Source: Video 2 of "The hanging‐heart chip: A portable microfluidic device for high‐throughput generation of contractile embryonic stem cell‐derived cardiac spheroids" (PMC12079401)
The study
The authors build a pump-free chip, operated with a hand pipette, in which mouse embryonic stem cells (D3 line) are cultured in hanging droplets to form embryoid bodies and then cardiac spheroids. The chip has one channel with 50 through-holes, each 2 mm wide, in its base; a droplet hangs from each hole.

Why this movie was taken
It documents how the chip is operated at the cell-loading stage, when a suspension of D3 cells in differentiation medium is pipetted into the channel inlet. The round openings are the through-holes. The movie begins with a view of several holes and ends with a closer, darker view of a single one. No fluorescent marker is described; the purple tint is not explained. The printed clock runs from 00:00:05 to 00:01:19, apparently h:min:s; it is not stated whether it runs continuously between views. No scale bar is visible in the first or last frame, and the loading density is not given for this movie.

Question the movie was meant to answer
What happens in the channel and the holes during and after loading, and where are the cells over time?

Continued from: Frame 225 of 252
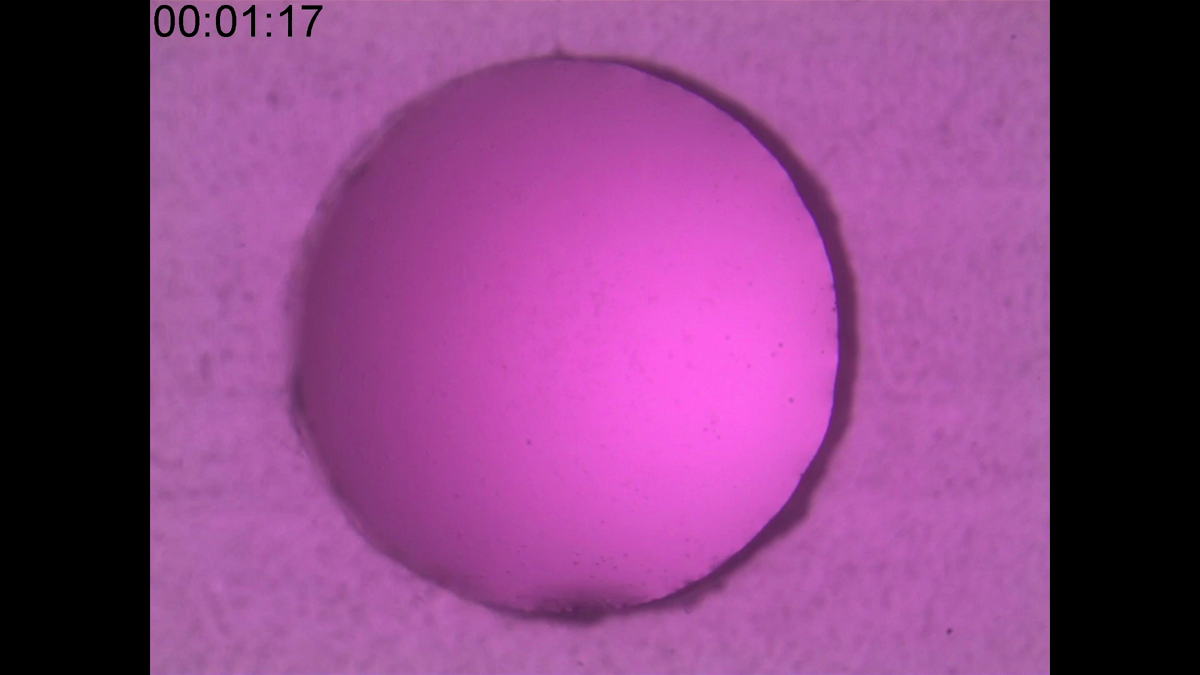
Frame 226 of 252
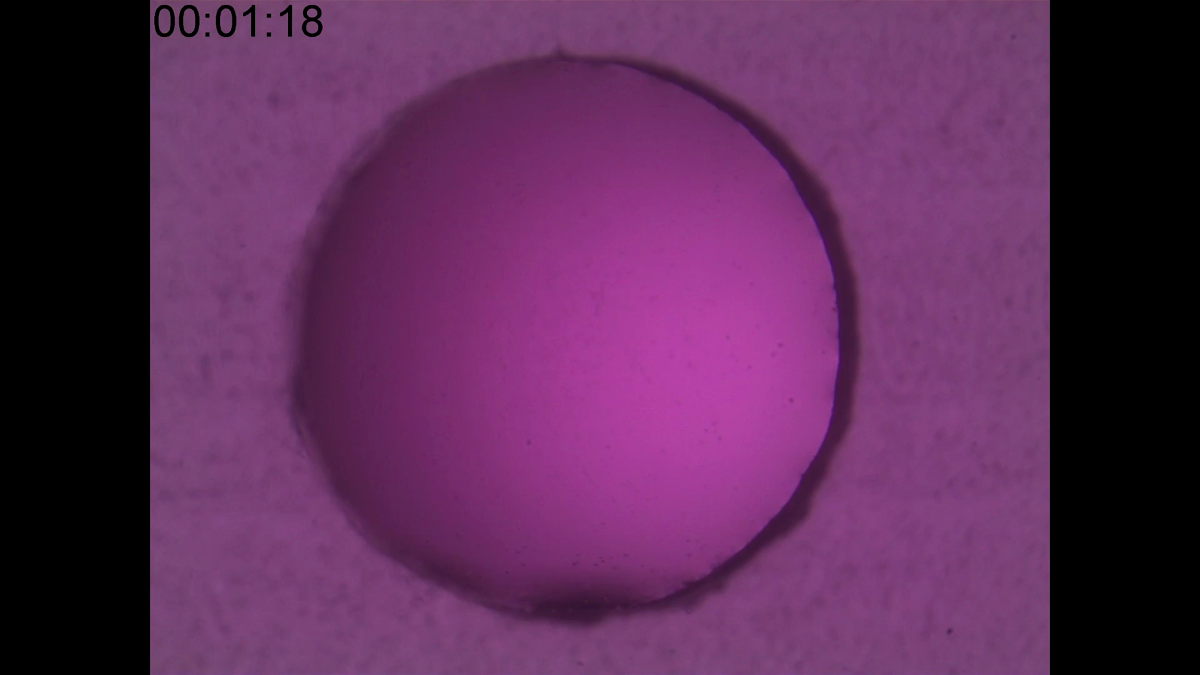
The droplet stays strongly bent in its fifth wash pulse, and its stem cells have not visibly moved. The liquid and the solid floor dim together by roughly the same proportion, so this is most likely a video fade-out; a pH shift or loss of medium would not darken the floor equally. The one probable real change is that the steep meniscus at its usual rim site spreads a little further along the edge, as expected if liquid is still entering and channel pressure is still rising.

The central cells remain faint mottling in the same area, with no streaming toward the rim, so they are probably still riding the lowered surface out of focus. Because the view is fading before the surface relaxes, their recovery from this pulse may not be shown. Retention therefore rests on the four completed cycles, and aggregation into an embryoid body remains unseen.

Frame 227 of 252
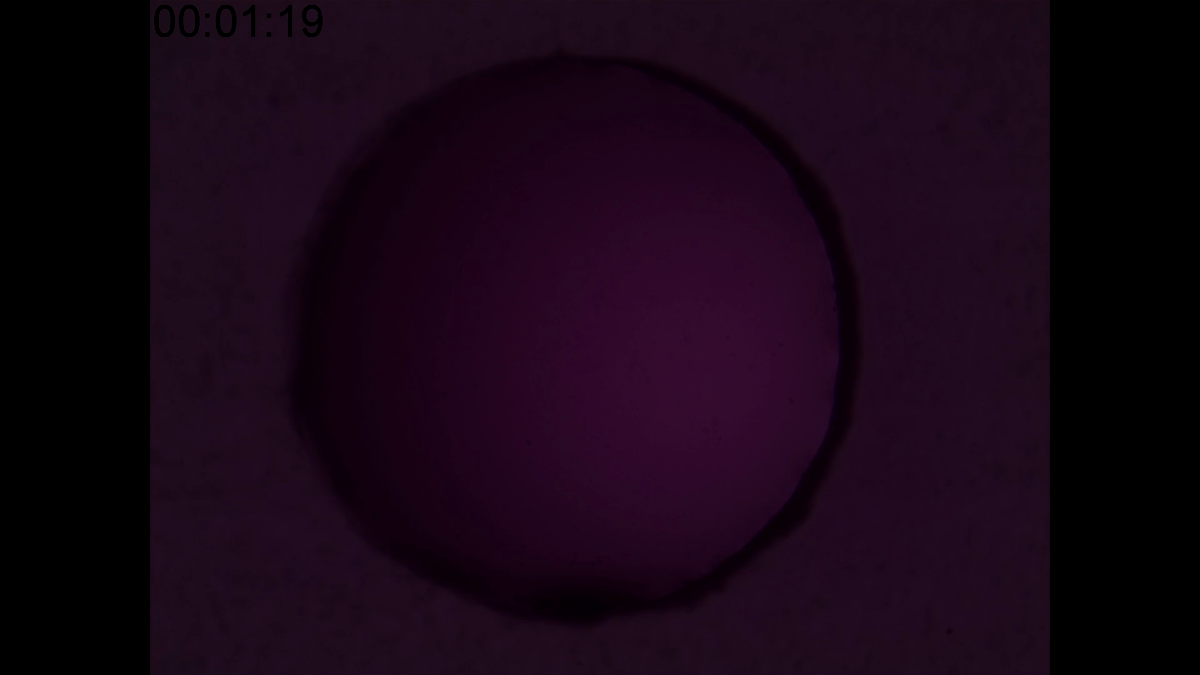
The droplet is still bulging in its fifth wash pulse as the view fades almost to black, and its stem cells show no detectable response. Liquid and solid floor darken together, as in the previous second, so this is the fade-out finishing. The lens-like shading and the steep meniscus at the usual rim site persist, so the surface has not yet relaxed and channel pressure is probably still raised.

A few coarse specks remain in place, but the central cells are now too faint to follow, so their recovery from this pulse is not shown in this view so far. The evidence still supports settling onto the droplet's lower surface, then retention of a loose layer through four completed cycles. Clearing of cells from the floor between holes has not been demonstrated, nor has cadherin adhesion or compaction into an embryoid body, which generally takes hours to a day.

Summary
Each hole holds medium as a droplet pinned at its rim. Surface tension supports the liquid, gravity brings stem cells down, and the curved lower surface offers them a collecting place without a solid floor. On the first clock (loading), an air-liquid front entered at about 10 s and left the field by 24 s; droplets bulged as soon as they filled. On a second clock (0 to 21 min, one hole), fine specks, most likely D3 cells, went from sparse to a loose central layer. Landed cells crept inward by about 6% of their distance per minute, still doing so at the end. On a third clock (to 79 s, wash), the surface started flat, then bulged and relaxed repeatedly, with onsets near 9, 28, 46, 60 and 75 s. The paper's chip-operation movie shows the likely cause: medium is withdrawn at the outlet and fresh medium pipetted into the inlet, several times over. The cells blurred with each bulge and returned after the first four; the view faded during the fifth, and a last card says the device goes into the incubator. No compact aggregate formed, as expected: in the paper's 0 to 48 h time-lapse, cells gather over about 2 h, clump by about 8 to 11 h and are compact by about a day.

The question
The movie answers partly. It clearly shows liquid reaching every hole in view and being held there (frames 27 to 52). It shows, in one hole, cells probably raining onto the interface and sliding toward its lowest point over about 20 minutes (frames 75 to 108), then staying there through four completed wash cycles (frames 131 to 225; bent at 150, recovered at 197). Specks in the hole, a few of them dust, numbered about 385 to 405 in every flat phase, and about four in five were found again within 7 µm after each cycle. Recovery from the fifth is not shown (frame 227). The movie does not show cells travelling in during loading, equality among the 50 droplets, or clearing of cells from the floor between holes. Identifying the specks as cells rests on size and behaviour, without a marker.

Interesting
1. The cell layer spreads by a few percent, blurs and returns with the interface, within seconds, faster than cells could resettle. Cells probably ride the descending liquid and are sheltered from channel flow. Confident, because most return to the same places, though losses of a few percent would be missed. Test: labelled cells with side-view imaging, plus counts in the outflow.

2. Cells slide inward while the droplet bulges, faster the farther out they are, but the layer shows no net contraction (within about 0.3%) over 67 s of washing, when the settling rate would give 6 to 7%. The surface was flat for about half that time, so slope probably drives convergence, although early adhesion or packing could also slow it. Droplet shape could then set when cells make contact and how round the embryoid body becomes. Moderate confidence. Test: hold droplets at different curvatures, track cells for an hour, and measure embryoid body size and shape at 24 h.

3. The layer survives washing while still spaced apart, so retention probably does not need cadherin adhesion. Moderately confident; contacts are unresolved. Test: repeat washing in low calcium or with E-cadherin blocked. Retention should persist, while later compaction should fail.

4. Dark specks collect beside one edge of the hole, from about five in the first two pulses to fifteen by the fourth. The wash may push stranded cells off the floor into holes rather than only out of the chip. Low confidence; they could be debris. Test: image the floor and the hole margin together with labelled cells.

